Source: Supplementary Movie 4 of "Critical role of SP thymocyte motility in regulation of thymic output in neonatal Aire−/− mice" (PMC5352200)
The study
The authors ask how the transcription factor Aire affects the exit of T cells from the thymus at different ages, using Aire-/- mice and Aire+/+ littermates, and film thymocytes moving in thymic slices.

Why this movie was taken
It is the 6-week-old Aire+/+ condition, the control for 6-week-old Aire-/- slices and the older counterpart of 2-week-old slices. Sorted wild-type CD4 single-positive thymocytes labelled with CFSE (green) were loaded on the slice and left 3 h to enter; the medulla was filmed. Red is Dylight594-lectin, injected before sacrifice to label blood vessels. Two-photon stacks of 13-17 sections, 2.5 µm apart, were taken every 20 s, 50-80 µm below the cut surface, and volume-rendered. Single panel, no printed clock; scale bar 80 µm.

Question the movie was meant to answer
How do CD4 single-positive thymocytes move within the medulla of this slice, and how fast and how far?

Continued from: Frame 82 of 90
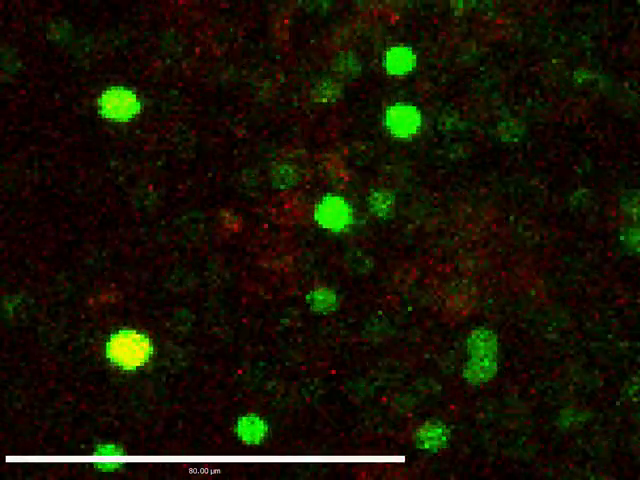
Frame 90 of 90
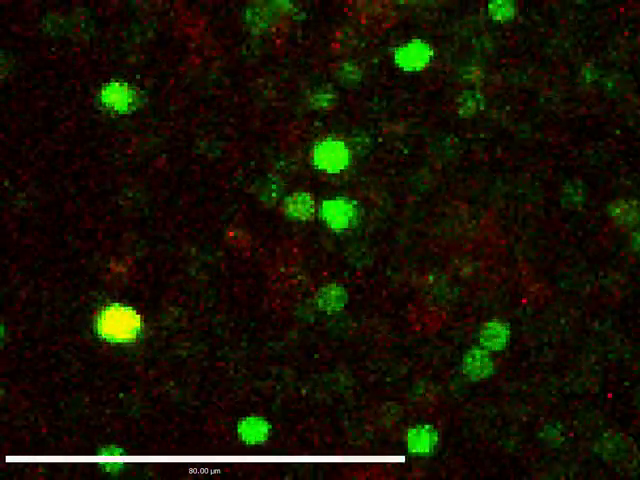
Directed and confined crawling coexist to the end of the movie. The upper central thymocyte, often paused before, crawls along one fairly straight course, about 16 µm in 160 s (6 µm/min), stretching along its path midway. It leaves the top cell behind and stops about 12 µm from the lower central one, which nets only 1 µm, so one polarity now holds in just one of these neighbours.

A dim thymocyte below, probably the lower cell's former partner, comes up to touch its underside and is about 10 µm away again 20 s later, so such associations can be remade as briefly as they break, unless two cells swapped in depth. Another closes on its flank and overlaps it, and one appears on the opposite side in the last 20 s. It probably slipped past, although another cell arriving from depth would look the same.

The dual-signal cell goes out and back, then jumps 5 µm. Two cells below it sway similarly while the lower central and upper left-hand cells do not, so local tissue movement may add to the repolarisation I emphasised at frame 82.

The paired dim cells pivot but stay adjacent. No exit through a vessel was resolved; these thymocytes mostly re-explore local ground, with occasional longer runs.

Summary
CD4 single-positive thymocytes in this 6-week-old Aire-sufficient medulla crawl in bursts, pauses and turns over about 30 min, mostly re-exploring local ground. One large thymocyte shows the full range: it polarises, sprints and travels about 36 µm between 2 and 7 min, then extends and withdraws competing protrusions with under 1 µm net gain until about 12 min, shifts 10 µm by 15 min, and gains another 12 µm near 21 min before fading, probably into another depth. The dual-signal thymocyte bursts at 4 min, repeatedly reverses, and ends only about 6 µm from its 7-min position. An upper central thymocyte, quiet for most of the first 20 min, bursts, and after 27 min crawls fairly straight for 16 µm. Pausing and running are therefore interchangeable states. From other work, actomyosin probably drives this crawling, while stromal adhesion and chemokines shape it; none of these is labelled. No exit through a vessel was resolved. The stroma itself drifts about 6 µm in one direction, mostly in the first 13 min, so long-interval displacements are inflated. Steps of separated cells are essentially uncorrelated overall, so short bursts are real movement, though neighbours near the lower edge sometimes sway together.

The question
Partly answered. The thymocytes move by intermittent, frequently turning crawling. Whole-track mean speeds of eight followed cells run from about 2-4 µm/min (left-hand, two central and one lower-edge cell) to 7-10 µm/min (top, sprinter, dual-signal and side-entering cells), with 20 s bursts of 16-26 µm/min. For comparison, thymocytes after positive selection are reported at 12-16 µm/min (PMC4528182). Paths of 17-23 µm often net only 2-8 µm (frames 17, 23, 66, 82). Most range is short: four cells followed for 28-30 min net about 10-14 µm once drift is removed, and the most active of them crawls about 270 µm for 13. Two cells go farther: the sprinter nets about 40 µm in 20 min, and the side-entering cell about 33 µm in 11 min if its identity holds. These are projection measurements that favour bright cells and miss depth, while centroid jitter inflates the slowest speeds. One slice cannot show an Aire effect.

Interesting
1. Two dim thymocytes stay adjacent from about 2.5 to 30 min, centres within about 9 µm, pivoting and shifting together while other neighbours separate. They may adhere to each other or share a dendritic or epithelial cell. The association is fairly certain, though overlaps at 14-17 min could hide a swap; the cause is not. Label CD11c and epithelium, and block LFA-1 or deplete dendritic cells.

2. Protrusion often fails to produce progress (frames 27-36, 47) and a stretched cell moves sideways (59), all in the former sprinter, which had travelled efficiently minutes earlier. Other cells move while round (7, 70). Traction, rather than protrusion, may limit displacement and may vary from place to place. Moderately unsure, since most evidence comes from one cell and overlap can add lobes. Image Lifeact with a membrane marker in 3D at 2-5 s intervals, with integrin or myosin inhibition.

3. Lectin-channel signal marks only some cells. CFSE saturates in all the brightest ones, so neighbours that look equal may differ severalfold; bigger saturated profiles tend to carry more of it, which keeps bleed-through the simplest reading. Hints in dim cells are no stronger than overlying stroma can give. A rounded, 8-9 µm lectin patch shifts farther than the stroma before fading near 14 min, so it may be a lectin-binding cell rather than a capillary; low confidence. Test with lectin-free and CFSE-only slices, spectral imaging and CD4/F4/80 staining.

